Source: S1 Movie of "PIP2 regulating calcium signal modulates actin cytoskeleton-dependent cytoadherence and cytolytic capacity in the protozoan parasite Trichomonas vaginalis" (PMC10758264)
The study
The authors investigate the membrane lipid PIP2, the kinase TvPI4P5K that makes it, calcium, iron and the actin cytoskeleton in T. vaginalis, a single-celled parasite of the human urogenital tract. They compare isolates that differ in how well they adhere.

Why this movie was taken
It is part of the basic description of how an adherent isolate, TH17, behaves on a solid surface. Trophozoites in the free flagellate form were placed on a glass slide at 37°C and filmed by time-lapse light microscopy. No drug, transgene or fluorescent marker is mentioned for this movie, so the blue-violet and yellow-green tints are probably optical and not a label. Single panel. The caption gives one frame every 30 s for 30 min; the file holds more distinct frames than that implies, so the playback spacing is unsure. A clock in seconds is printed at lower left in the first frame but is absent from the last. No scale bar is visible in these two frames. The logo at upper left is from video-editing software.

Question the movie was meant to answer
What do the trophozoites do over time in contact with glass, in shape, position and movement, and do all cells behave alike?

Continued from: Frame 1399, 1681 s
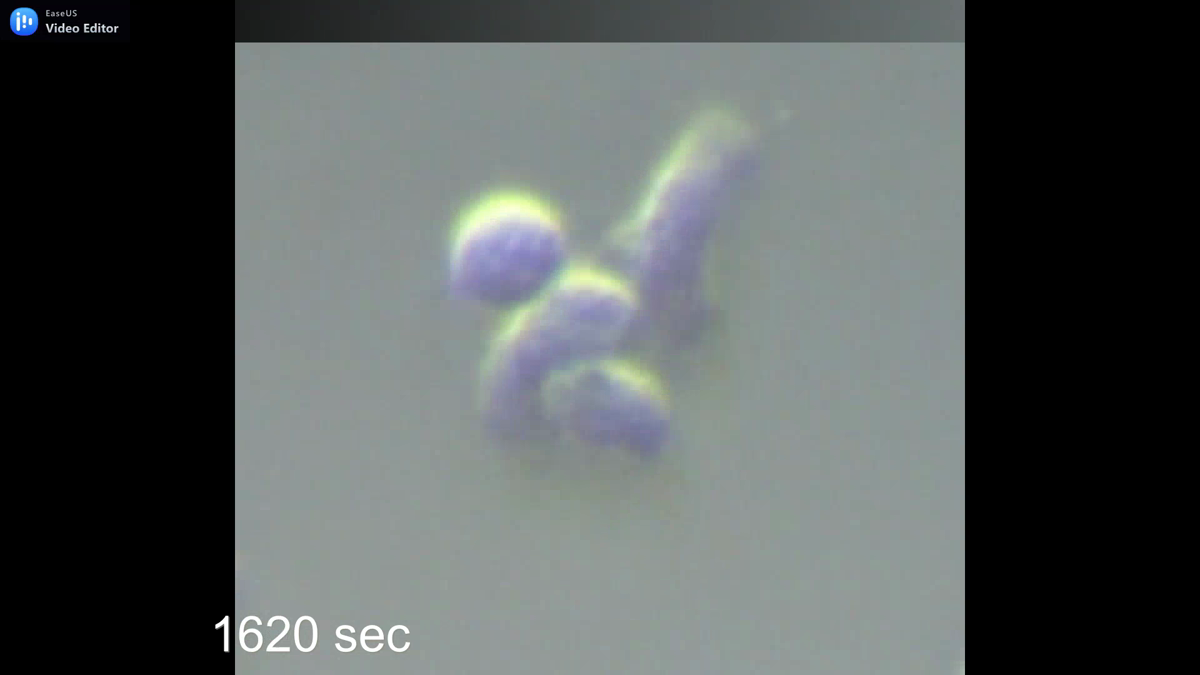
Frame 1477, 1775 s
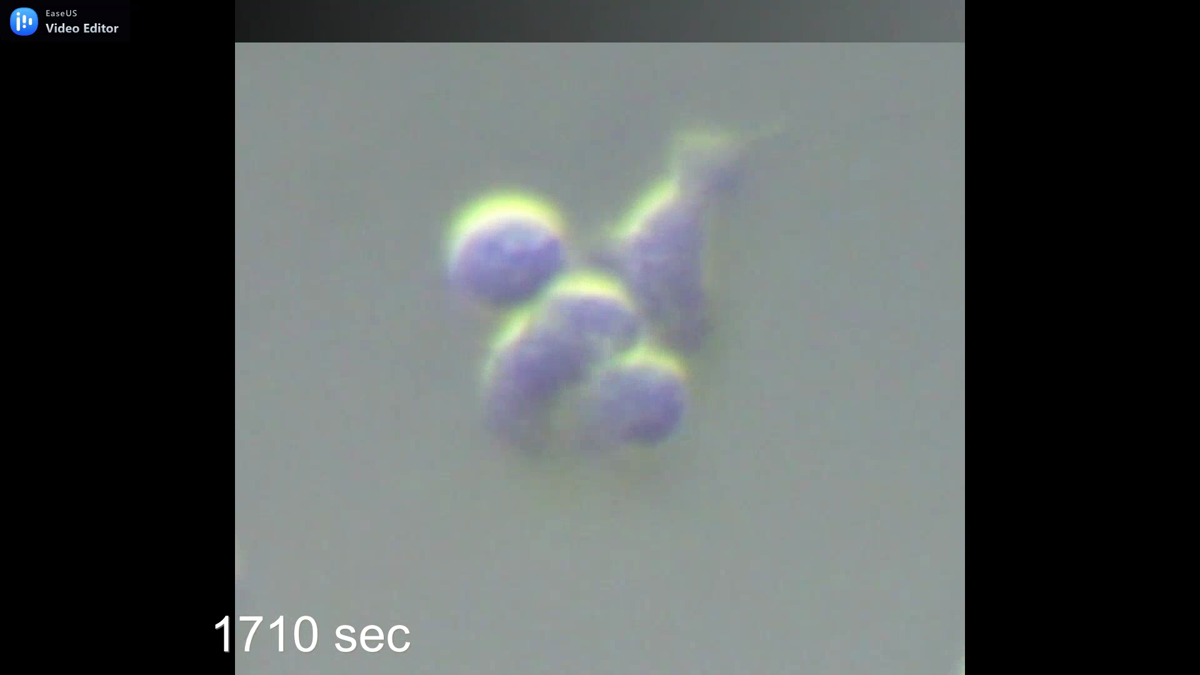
The upper-right trophozoite is pulling its bulk inward and losing its hold at the outer end. The column narrows there from 1650 s on the clock, and by 1710 s a broad, wedge-shaped body is joined by a thin neck to a small, pale cap that has retreated slightly. The release I played down at 1620 s has therefore resumed. A fine filament beyond the cap could be a retraction fibre under tension or a flagellum. The arm base keeps its granules and merges into the wedge; cortical contraction probably drives cytoplasm back toward the cluster.

The lowest cell's pale end fills by the later 1650 s images, then draws away from the second cell's limb while the clock reads 1680 s, leaving a compact, nearly round body and faint material in the gap. This suggests abrupt loss of one contact and cortical rounding, so its amoeboid shape appears reversible. The second cell thickens along its inner side, perhaps relaxing into the vacated space. The upper-left cell stays round.

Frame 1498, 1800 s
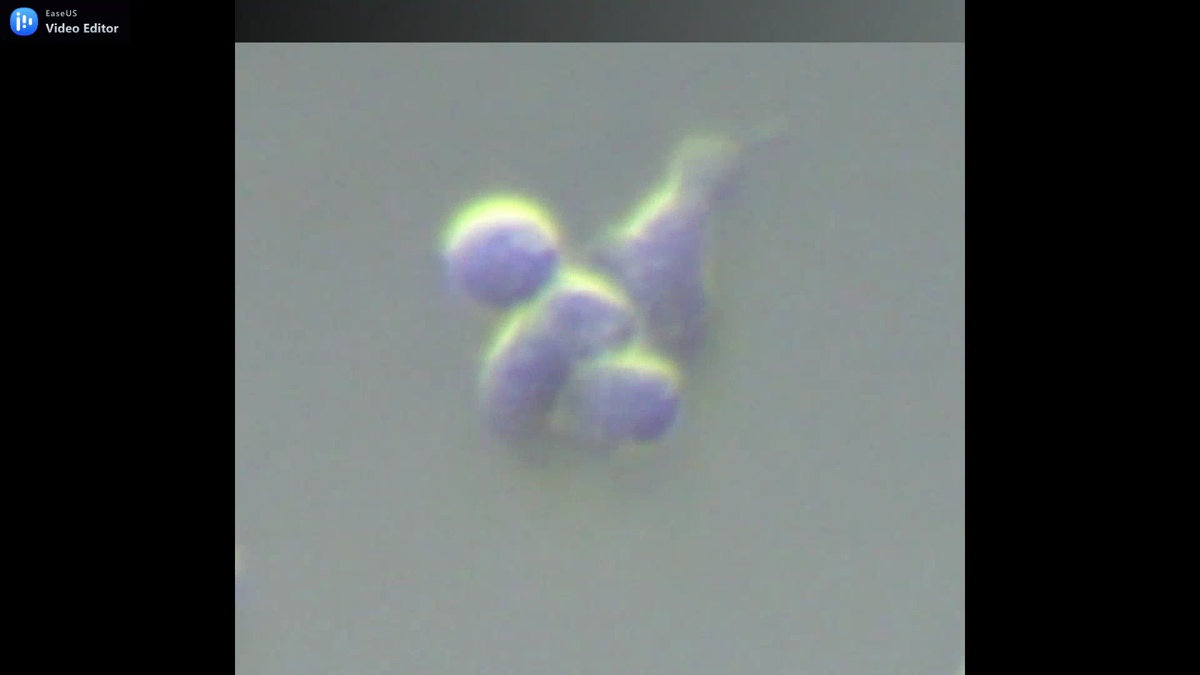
The lowest trophozoite reaches back toward the second cell, so the rounding seen at 1710 s on the clock was only a pause in its amoeboid activity. It broadens into an oval, mostly in the later images, and a pale, granule-poor side fills much of the gap. This fits a new actin-supported protrusion, possibly spreading along residual material left by the lost contact. As it widens, the second cell's mottled inner side draws in and its body slims into a crescent, so the two again remodel together.

The upper-right cell keeps its outer cap and filament, while its neck thickens into a smoother taper. Cytoplasm has probably re-entered it, so release has stalled.

The upper-left cell remains round and compact to the end. In this movie, three cells changed form at different times, repeatedly and reversibly, without crawling away; one never clearly did. The clock is now absent, so these last steps cannot be timed.

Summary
*T. vaginalis* trophozoites can switch from a compact, swimming flagellate to an amoeboid form on a surface. Other work on TH17 shows that this switch and cell migration need actin assembly (PMC10434240); here only shape is visible. Clock times are used where printed. At 0 s all four cells were compact and touching. The lowest probably changed first, becoming long and irregular by 90 s, then repeatedly bending, lengthening and shortening beside its neighbour. The upper-right cell stayed compact until about 570–600 s, made a first extension at 630 s that partly pulled back by 660 s, then nearly doubled in length by 690 s. It moved granular cytoplasm back and forth between held ends, was branched by 1110 s, and narrowed to a small outer cap by 1710 s. The second cell deformed reversibly early on, then pushed a lobe into the junction three times. The first two advanced over minutes and withdrew in about a minute (around 840 s and 1170–1200 s); the third, complete by about 1500 s, stayed. The lowest cell rounded around 1680–1710 s, then broadened again. The upper-left cell stayed round. Protrusion, contraction and persistent adhesion probably produced these cycles, with little net travel.

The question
The movie answers partly. Trophozoites in contact with glass change form repeatedly and reversibly, but not alike: three become irregular at different times, and one stays compact (compare 0 s, 540 s, 1230 s, 1500 s and the last frame). Position changes little; the cells extend and retract within a persistent cluster, and none crawls away, although TH17 amoeboid cells do crawl in other work, where about 60% were amoeboid after an hour (PMC10434240). One round cell among four is therefore not surprising. Attachment to glass is inferred from held ends and thin margins, because no side view or adhesion marker is present. Four touching cells cannot give the isolate's response frequency, refocusing imitates or hides changes in thin margins, and the clock updates only every 30 s, so rates are approximate.

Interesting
1. The upper-right cell's outer end stays within about a third of a cell diameter of the same place for many minutes while its cytoplasm retreats and returns (810–1500 s). A long-lived adhesion could outlast the lamella's contents. Moderately sure; interference reflection microscopy with an F-actin reporter would test it.

2. The second and lowest cells often remodel together (390 s, 1200 s and the end), and the second cell's lobes advance slowly but withdraw fast. Cell–cell adhesion might transmit tension, hold the cells back from migrating and give way abruptly. Low to moderate confidence, because crowding or coincidence could look similar. Compare isolated cells with pairs, or cut a contact by laser and look for recoil.

3. The upper-left cell stays round throughout despite touching active neighbours. It may lack a firm glass contact, or differ in PIP2, calcium or cell-cycle state. In the paper's calcium movie, an untreated TH17 cell spreads as its calcium signal rises, which makes calcium a candidate. The persistence is clear, the cause unknown. Imaging calcium and PIP2 reporters alongside the glass-contact area in many cells, then moving round cells onto fresh glass, would separate these.

